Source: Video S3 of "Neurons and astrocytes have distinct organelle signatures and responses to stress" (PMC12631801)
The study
The authors label six organelles at once in live primary rat cortical neurons and astrocytes, grown as separate cultures, and use spectral confocal imaging to compare the organelles' shape, position, movement and proximity to each other, with and without acute stress.

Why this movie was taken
It follows two of the six organelles, Golgi (Venus-SiT) and lysosomes (Lamp1-mTurquoise), over time. Two panels side by side, most likely neuron left and astrocyte right, as no panel labels are printed. Colours are not stated; green is probably lysosomes and magenta probably Golgi. Cells are probably untreated controls. Each frame is a single confocal plane, unmixed and deconvolved, one every 5 s; the printed clock runs from 0:00 to 4:55. Scale bar appears to read 3 µm.

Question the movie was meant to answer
How do lysosomes and Golgi lie and move relative to each other over about 5 min in each cell type, and do they stay close or separate?

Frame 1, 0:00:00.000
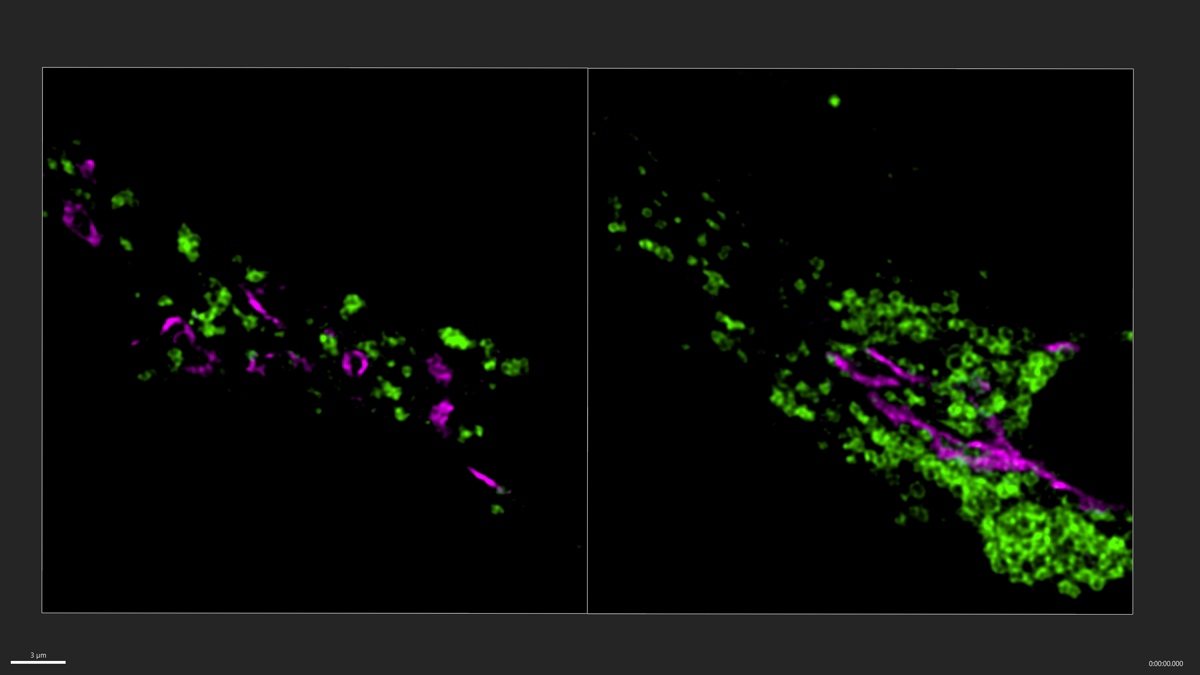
The two cells, probably a neuron and an astrocyte, each carry both ends of a supply route: the Golgi, marked by the sialyltransferase Venus-SiT, and the lysosomes, marked by the membrane protein Lamp1. In cells generally, the trans-Golgi sorts newly made hydrolases and Lamp1 toward endosomes and lysosomes. Dynein draws both organelles toward the cell centre, while kinesins carry lysosomes outward along microtubules. The movie asks whether the two stay neighbours over five minutes or drift apart.

At the start, the neuron's Golgi appears as separate short ribbons, curls and a ring strung along the cell body, with small lysosome clusters between and beside them. These pieces may be linked above or below this single plane, so they need not be true fragments. The astrocyte's Golgi forms long, roughly parallel ribbons that join in a thicker band, flanked by a crowd of lysosomes. Many lysosomes appear as rings because Lamp1 sits in the limiting membrane around an unlabelled lumen; some may be late endosomes, which also carry Lamp1. Farther out, the astrocyte's lysosomes are sparse and separate, probably a more mobile pool. Golgi and lysosomes lie side by side with little overlap, but light microscopy cannot tell closeness from membrane contact.

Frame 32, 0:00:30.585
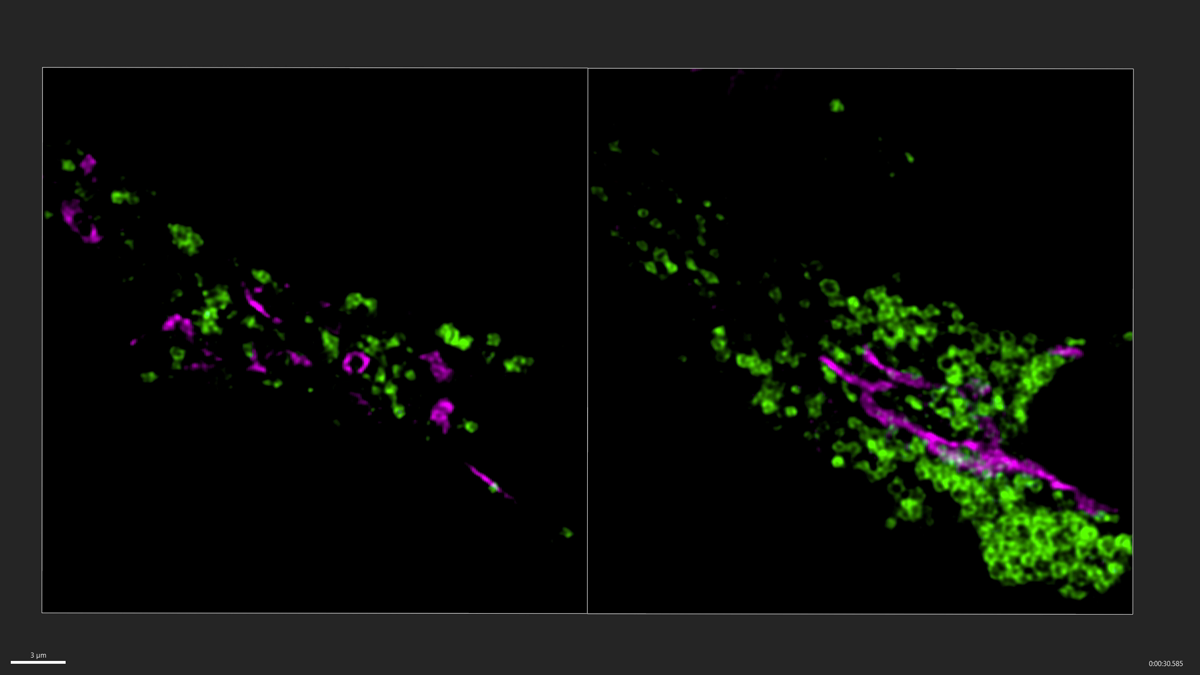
Lysosomes are the mobile partner and the Golgi is the fixed one: over 30 s every Golgi piece in the neuron, including the ring, holds its place, while some lysosomes travel. A neuronal lysosome beside the outermost Golgi strand stays put for about 20 s. What is probably the same one then appears roughly 4 µm farther out within 10 s. That pause followed by a straight run at about 0.4 µm/s fits motor transport along a microtubule rather than diffusion. Its motor is unclear, since dendritic microtubules point both ways. Another small Lamp1 body stays on the strand, so leaving is selective.

In the astrocyte, the sparse outer lysosomes rearrange most, as peripheral lysosomes do in other cells [PMC12864862], whereas the packed cluster keeps its outline, probably through crowding or tethering. The tip of its lower Golgi ribbon meets the upper ribbon within 5 s and stays joined, by touching, linking or tilting into the plane. Lamp1 overlap on the thick Golgi band roughly triples, from 6 to 18% of its area, probably as lysosomes slide against it or stack within the optical section.

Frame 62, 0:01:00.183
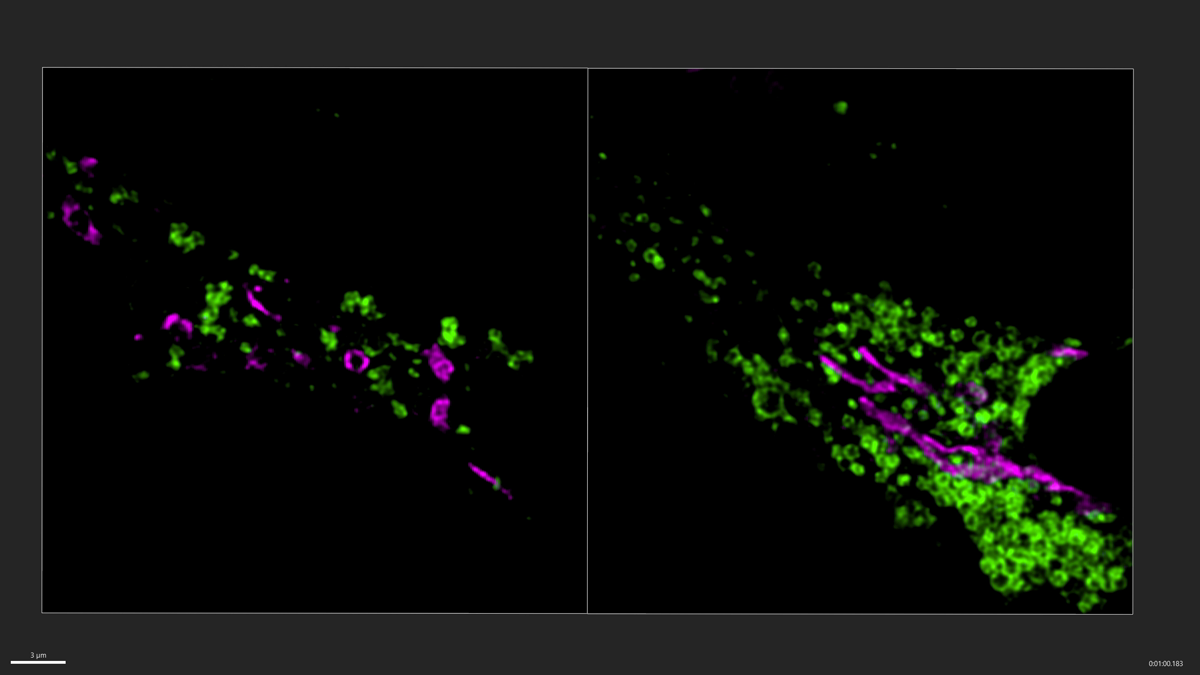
Lysosomes keep reshuffling around a Golgi that keeps its layout in both cells, so neighbours change while the overall arrangement holds. In the neuron, the lysosome that had run outward leaves view within about 5 s, by further transport or by dropping out of the plane. A Lamp1 body remains on the outermost Golgi strand for another 30 s, which fits tethering or a lack of engaged motors. Nearby clusters change shape without dispersing, while the Golgi ring and curls stay in place.

In the astrocyte, the join between the lower and upper Golgi ribbons lasts until about 0:40, then a clear gap opens, so it was a contact or a short bridge rather than a lasting one. The thick Golgi band resolves into two strands around a narrow gap, and its Lamp1 overlap falls by more than half: lysosomes probably slid past or shifted in depth. On the cell's outer flank beyond the ribbons, Lamp1 outlines a ring about 2 µm wide from 0:55, perhaps small lysosomes surrounding an unlabelled body, or one enlarged lysosome; no fusion is resolved. The packed cluster still holds together.

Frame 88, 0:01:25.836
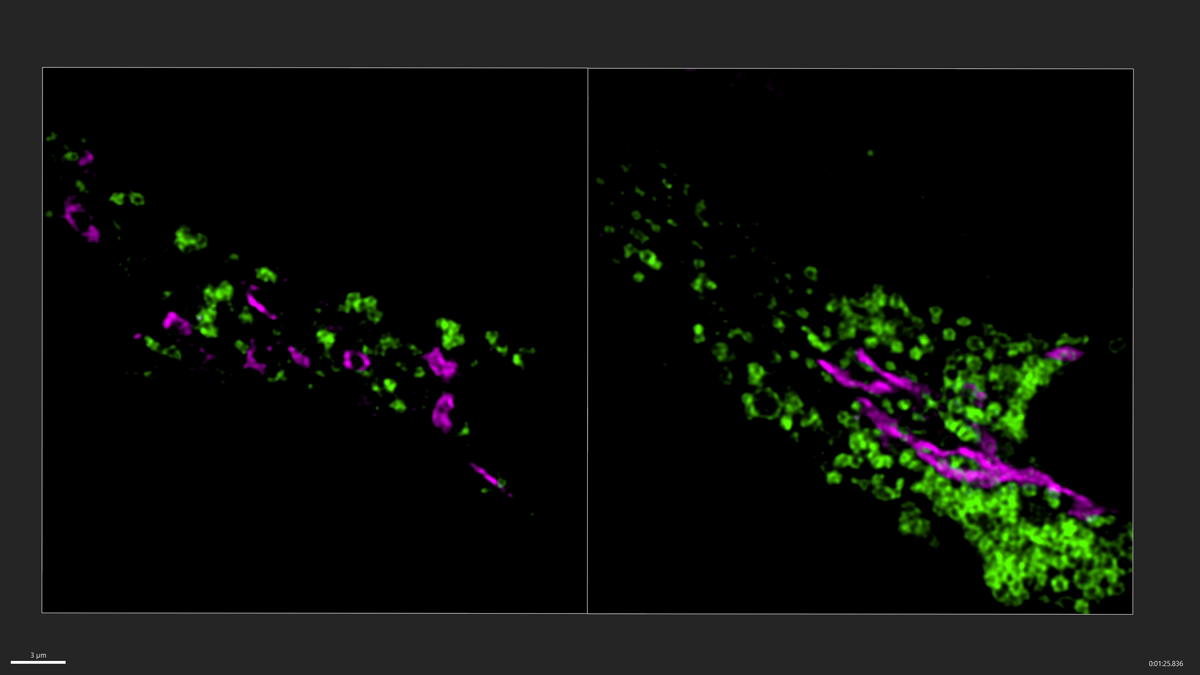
Lysosomes keep exchanging positions locally while the Golgi acts as a stable landmark, so in both cells the two stay neighbours without any particular pairing having to last. In the neuron, the Lamp1 spot on the outermost Golgi strand is still there after another 25 s, strengthening the case for tethering. Near the far Golgi pieces, a compact Lamp1 clump resolves into two side-by-side rings. These are probably adjacent lysosomes separating, though fission or rotation in the plane could look the same.

In the astrocyte, the roughly 2 µm ring persists and now shows a thinner, more continuous Lamp1 outline. This favours one enlarged lysosome or late endosome over small lysosomes around an unlabelled body. Lamp1 overlap on the thick Golgi band stays low and flickers, as expected if lysosomes pass above or below it. The gap between the lower and upper Golgi ribbons stays open throughout. The packed cluster opens a small gap beside the Golgi but holds together, while the outer lysosomes again rearrange most.

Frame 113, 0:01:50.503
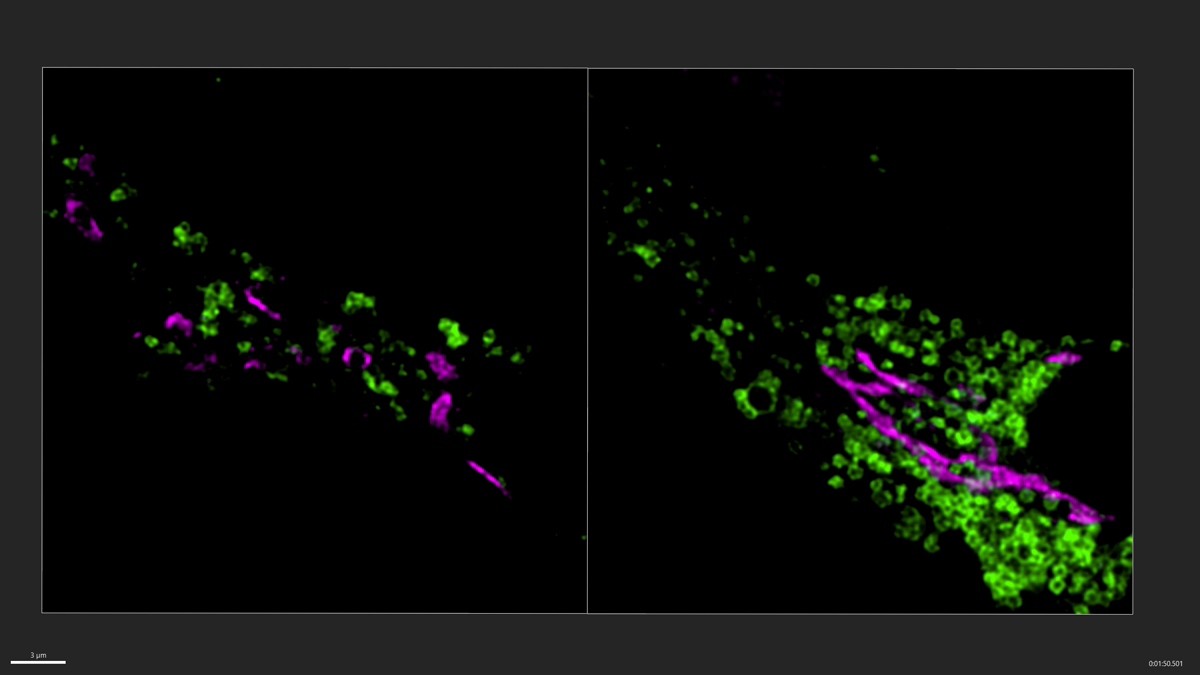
The astrocyte's Golgi ribbons join again: the tip of the lower ribbon closes its gap to the side of the upper one by about 1:40 and the two look continuous to the end of the interval. The ribbons had touched here earlier and parted, so this is a recurring approach, perhaps sliding, a tubular link or tilt into the plane. Stacks in mammalian Golgi ribbons are thought to be joined by stable or transient tubules [PMC6713163], but continuous signal does not prove fused membranes. The neuron's Golgi keeps its layout, although two mid-body pieces fade to about half or less, probably by leaving the plane.

Lysosomes still reshuffle around this scaffold. The astrocyte's 2 µm ring keeps a smooth inner rim but gains small Lamp1 bodies around it, suggesting an enlarged lysosome or late endosome with smaller ones docked on it; no fusion is visible. In the neuron, the two side-by-side rings become one compact body again, so their separation was probably transient rather than fission. A Lamp1 spot stays on the outermost Golgi strand throughout and is dimmer at the end.

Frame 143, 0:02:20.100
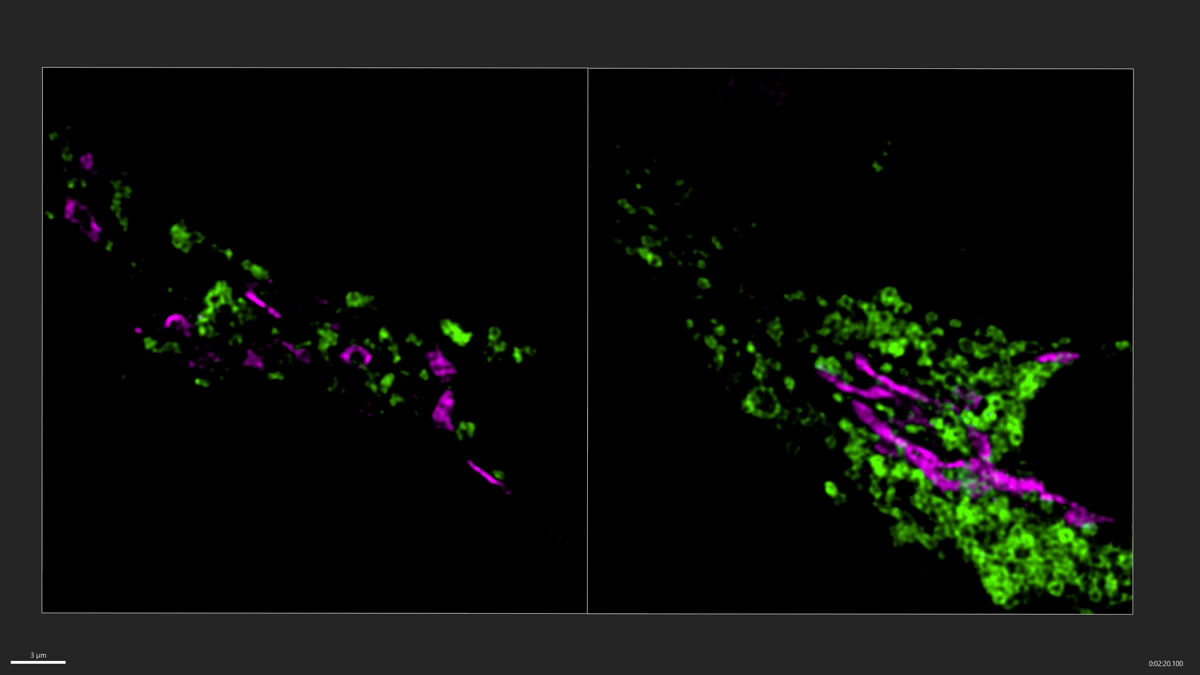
The astrocyte's Golgi ribbons part again: the join lasts until about 2:05, then the gap reopens by 2:15 and stays open to 2:20. Two joinings and two partings argue against a lasting membrane fusion; the ribbons probably slide together and apart or tilt through the plane, though a short-lived tubule is also possible. Meanwhile a short branch rising from the thick band strengthens, and a thin Golgi thread appears that nearly or fully reaches from it to the inner end of the upper ribbons. In the neuron, the two faded mid-body Golgi pieces partly recover in place, supporting focus loss rather than dispersal.

Lysosomes keep rearranging around both Golgi networks. The Lamp1 body on the neuron's outermost strand brightens again and is still there at 2:20, so this pairing has lasted since the start, by tethering or by quick replacement. A neuronal clump near the far Golgi pieces loosens into a short chain at the end. The astrocyte's large ring persists but looks smaller and more irregular, perhaps because the plane now cuts it nearer its edge.

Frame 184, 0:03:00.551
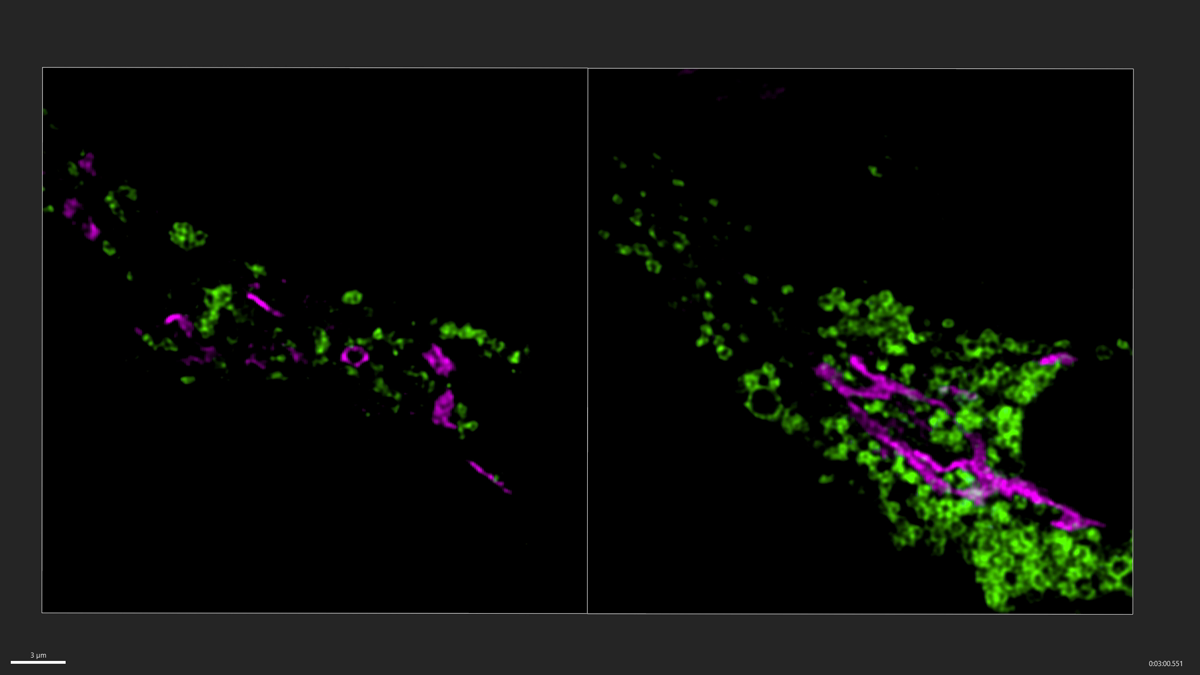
Golgi and lysosomes keep the same neighbourhoods, but each cell shows how differently single lysosomes behave within them. In the astrocyte, the large Lamp1 ring loses its outline at 2:40 to 2:45 and regains a smooth one of roughly 2 µm by 3:00, supporting the idea that the plane had cut it off-centre. Smaller Lamp1 rings now crowd against it. They may be docked for content exchange or simply crowded there; no fusion is resolved. The nearby crowd loosens at places along its edge without dispersing.

The astrocyte's short Golgi branch lasts throughout, and the thin thread from its tip spans to the upper ribbons at 2:50 and 3:00, looking broken in between. Its reappearance along one path suggests a standing tubule near the edge of the plane. The gap between the upper and lower ribbons stays open apart from brief faint bridging, while the lower ribbon's tip dims late.

In the neuron, the bright clump beside the two broad Golgi pieces spreads within about 10 s into a chain that then persists, perhaps aligned along microtubules. A Lamp1 body stays on the outermost Golgi strand for the whole interval.

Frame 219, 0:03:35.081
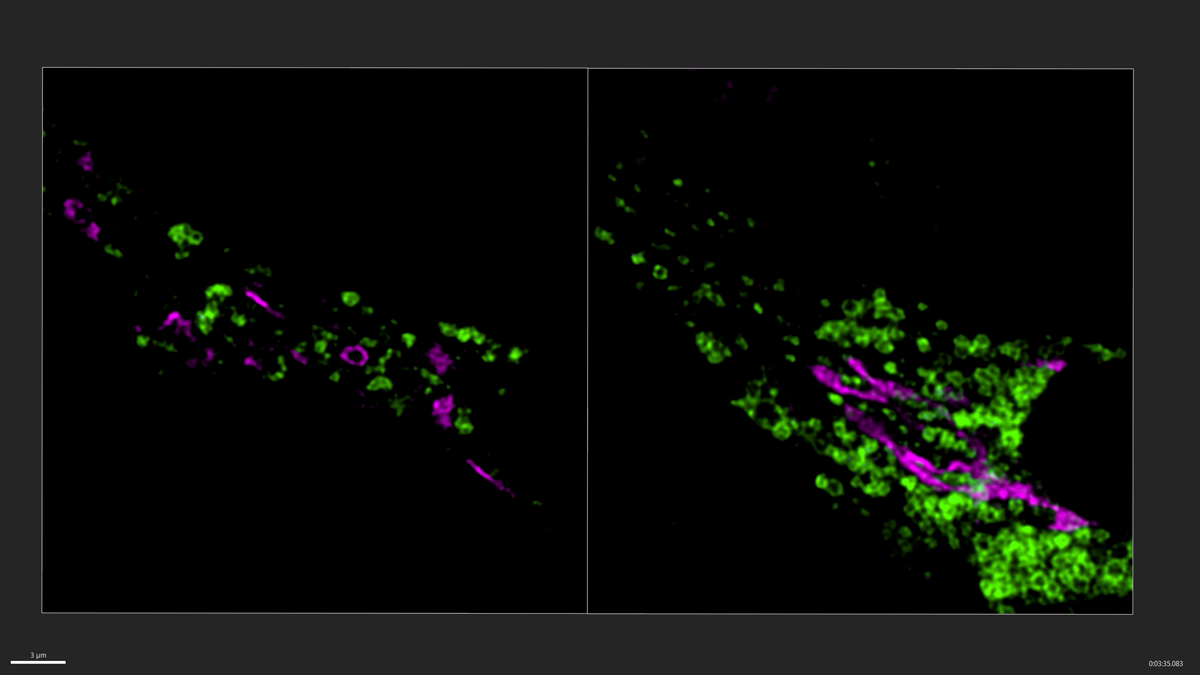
Lysosomes loosen their local groupings while the Golgi keeps its overall layout, so the two stay close in both cells through continual exchange of neighbours. In the astrocyte, the large Lamp1 ring stays open for most of the interval, turning angular at times, then appears flattened and pinched in the last 5 s, among small Lamp1 bodies; a separate ring of about 1 µm now sits against it. An earlier loss of its round outline reversed, so an off-centre cut is likeliest, though deformation or tubulation is possible; fusion or fission is not resolved. The upper lysosome group opens gaps, while the lower crowd's core stays packed, as expected if crowding holds the interior. Lamp1 overlap on the thick Golgi band rises again to about 15%, mostly where the branch meets it.

The astrocyte's thin Golgi thread spans from the branch to the upper ribbons again at 3:25 to 3:30, then breaks, and the lower ribbon's tip dims, probably by leaving the plane.

In the neuron, an elongated mid-body clump divides into separate compact groups, while the Golgi ring stays put. The Lamp1 body on the outermost strand dims to a faint remnant, and another appears beyond the strand's tip in the last 5 s; whether it is the same lysosome is uncertain.

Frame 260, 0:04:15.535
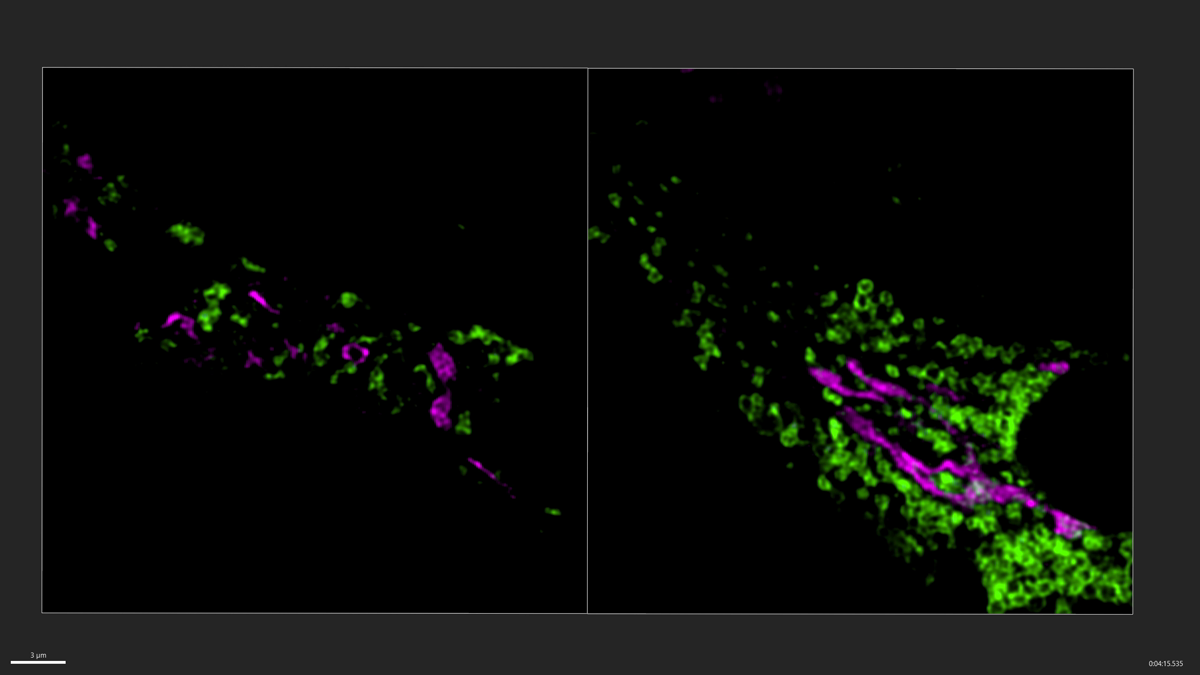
The Golgi keeps its layout in both cells while changing locally, and lysosomes keep exchanging places around it. In the astrocyte, the branch from the thick band joins the upper ribbons through a thin curved thread that stays continuous from 3:50 to 4:10, its longest unbroken spell, then breaks up and dims by 4:15. The thread has kept one path through repeated gaps, which favours a standing tubule grazing the plane over new tubules each time, though only volume imaging could tell. The lower ribbon's tip brightens again in place, supporting focus loss rather than retraction.

The astrocyte's large Lamp1 ring reopens only as a faint, ragged outline at 3:55 to 4:05, then is down to a partial arc, by leaving the plane, collapsing or dividing; the smaller ring beside it persists. The upper group reshuffles and thins, while lysosomes stay packed along the nucleus, the smooth curved void, and in the lower cluster. Lamp1 overlap lingers where the Golgi branches meet, perhaps through stacking in depth.

In the neuron, Lamp1 on the outermost strand is faint and intermittent. Beyond the strand a Lamp1 body reappears at 4:05 and brightens about 1 µm beyond the earlier faint one, but gaps in visibility prevent claiming continuous outward transport.

